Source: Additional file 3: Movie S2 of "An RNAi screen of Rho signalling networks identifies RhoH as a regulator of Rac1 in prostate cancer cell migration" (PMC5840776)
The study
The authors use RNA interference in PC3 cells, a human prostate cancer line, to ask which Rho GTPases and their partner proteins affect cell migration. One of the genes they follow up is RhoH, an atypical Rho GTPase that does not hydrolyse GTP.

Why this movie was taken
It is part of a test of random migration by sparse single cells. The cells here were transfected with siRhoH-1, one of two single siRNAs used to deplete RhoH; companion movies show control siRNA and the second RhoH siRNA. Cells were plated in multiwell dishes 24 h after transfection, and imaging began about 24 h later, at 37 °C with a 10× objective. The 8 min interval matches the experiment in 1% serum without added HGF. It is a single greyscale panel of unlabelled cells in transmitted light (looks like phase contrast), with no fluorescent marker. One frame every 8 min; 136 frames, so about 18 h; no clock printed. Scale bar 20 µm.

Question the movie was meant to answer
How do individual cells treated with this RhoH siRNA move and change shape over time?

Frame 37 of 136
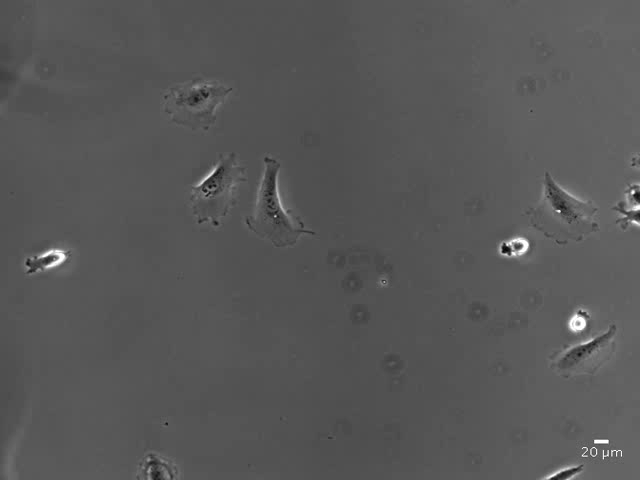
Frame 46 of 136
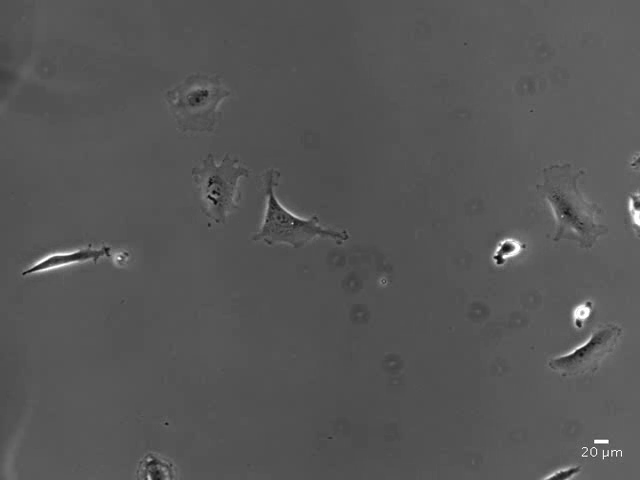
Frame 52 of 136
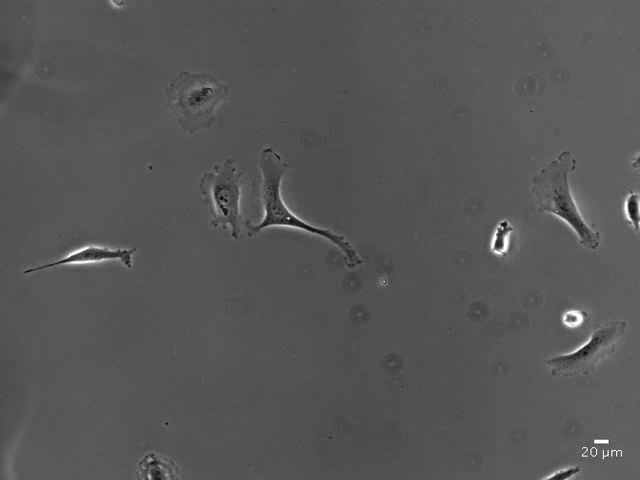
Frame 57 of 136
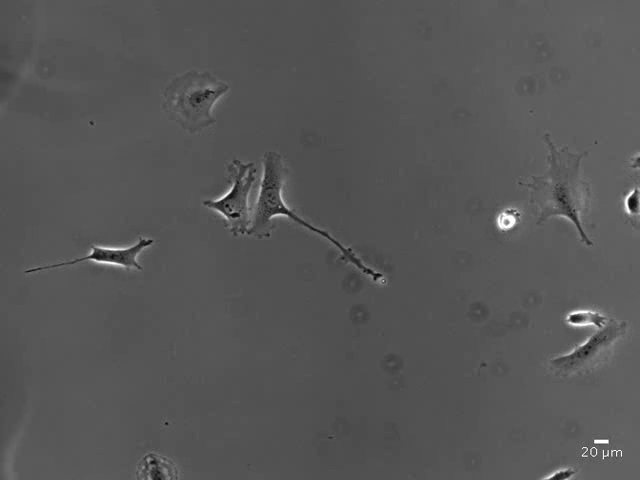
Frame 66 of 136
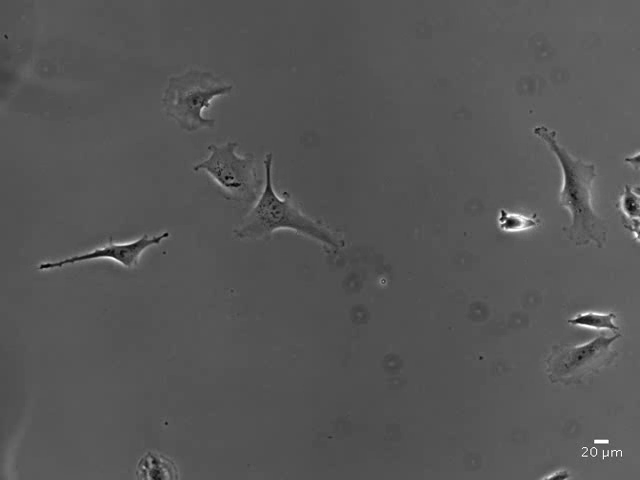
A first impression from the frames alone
Several cells that mostly do not touch settle into long-lived elongated or polarised states at about the same time. Seen: before about frame 55 the compact cell and the small cell keep rounding and putting out knobs or stubs, the large cell keeps reversing, and the disc-shaped cell has no clear rear. Between about frames 55 and 66 (7-9 h) the small cell becomes a spindle, the compact cell stops balling up and lengthens, the large cell adopts one lower front, and the disc-shaped cell forms a concave rear. In the later sampled frames the small and compact cells do not round fully again. The notes describe each change separately. Inference: a shared time-dependent influence could act, such as matrix deposited by the cells, conditioned or depleted low-serum medium, deepening knockdown, or imaging conditions. With four cells, coincidence remains possible.

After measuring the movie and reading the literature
Four of nine cells settle; synchrony unproven
In this one film 4 of 9 followable RhoH-siRNA cells stop rounding up or gain a lasting front or rear at around 7 to 9 hours, but the other 5 change earlier or do not settle then, so the overlap is compatible with chance.

A shared cause could not be tested: there is no replicate siRhoH-1 field, no medium or substrate manipulation and no RhoH measurement over time. The test that could be run, synchrony within the field, does not establish it.

The film follows nine sparse PC3 cells well enough to judge. Four settle at about 7-9 h. The small cell beside the crescent cell was near-round in 73% of frames up to 56 and in none after 60. The compact cell balled up for the last time at about 57-59, then lengthened slowly until about frame 97. The disc-shaped cell formed a bright concave rear over frames 55-59. The large cell, judged by eye, replaced its upper front with a lasting lower one at about 61-68. Drift, focus and illumination do not explain this.

Five of nine do not join. The left cell switched at 46 and later shortened. The middle-right cell grew a tail from about 46. The middle-left and right-edge cells kept changing, and the crescent cell shows no lasting switch. Two of the four were also not entering new states: the disc cell had a rear at the start, and the small cell was a spindle at about 16-20.

With one random change in each of nine cells, four would fall within 11 frames 22% of the time and within 14 frames 35%. Shifting tracks against each other gives p=0.085 for three of the named cells. Adding the left cell gives p=0.04, which counts against my reading but ignores that cells and features were chosen because they changed.

Neither companion field repeats it. Control aspect ratio stays at 1.8-2.0; siRhoH-2 rises less and later, and one of its cells formed a large concave rear near frame 20. Also against my reading, mean aspect ratio in this field climbs from 1.8 to 3.1. This is gradual, in one field, with some merged outlines. Matrix, medium or knockdown recovery could do it; deepening knockdown predicts the opposite.

The source paper fits two migration states to pooled tracks without a shape time course. Concave-rear formation in fibroblasts (PMC7463699) and cell footprints (PMC8257581) are known. My reading is individually timed, partly reversible switching with chance overlap (about 72%, inferred). Replicate fields started at different times after plating would decide it.

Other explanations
1. Gradual shared influence (cell-deposited matrix, conditioned or depleted 1% serum), about 20%. FOR: field AR climbs over about frames 35-102; footprints change migration in MDCK and, more mildly, RPE1 cells (PMC8257581). AGAINST: no such rise in control and only a weak one in siRhoH-2; the left cell shortens again. Untested.
2. Changing knockdown, about 4%. Deepening predicts the wrong direction: RhoH depletion reduces elongation and raises spread area. Recovery would fit the direction, but siRhoH-2 rises only weakly. RhoH level over time not measured here.
3. Imaging artefact, under 2%. Contradicted by checks and by real outline changes.
4. Cell cycle, about 2%. The small cell rounds and extends repeatedly with no division in the sampled frames; no marker.

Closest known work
Nearest opened: PMC7463699 (passages). Spreading Rat2 fibroblasts spontaneously form non-protruding concave regions that set the rear and give a crescent shape. Same kind of event as the 1 disc cell here. Differs: fresh spreading, other cell type. Left as new: only the loose clustering of such settling in 4 of 9 cells of one siRhoH-1 field, which is not established beyond chance.
PMC5840776 (source, opened). Same cells, two migration states; no shape time course.
PMC8257581 (opened, passages). MDCK and RPE1 footprints alter persistence; relevant to rival 1. Differs: patterned lines, other cells, no common switch time.
PMC5206284 (abstract only). Bistable lamellipodial fragments.
PMC5111583 (abstract only). LARP4 depletion elongates PC3 cells.

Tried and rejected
- Small- and disc-cell windows misplaced at first (a check small; a check all). Discarded and redone; compact, left and disc outlines of a check checked by overlay.
- Drift, focus, illumination: rejected.
- A sharp common change point: rejected; single-step fits at 46, 56, about 58 and 76-81.
- Phase-bright area as a field readout: no step at 55-66.
- Loss of bright balls as specific to siRhoH-1: weakened. Control also falls later (about 2-2.8 to 0.5 per frame, partial return) and siRhoH-2 has late rounding.
- Results against my own reading: p=0.04 with four tracks, the AR rise in this field only, the durable late shapes.
- Six searches (titles and abstracts only) found no report of synchronous late polarisation in sparse PC3 cells.

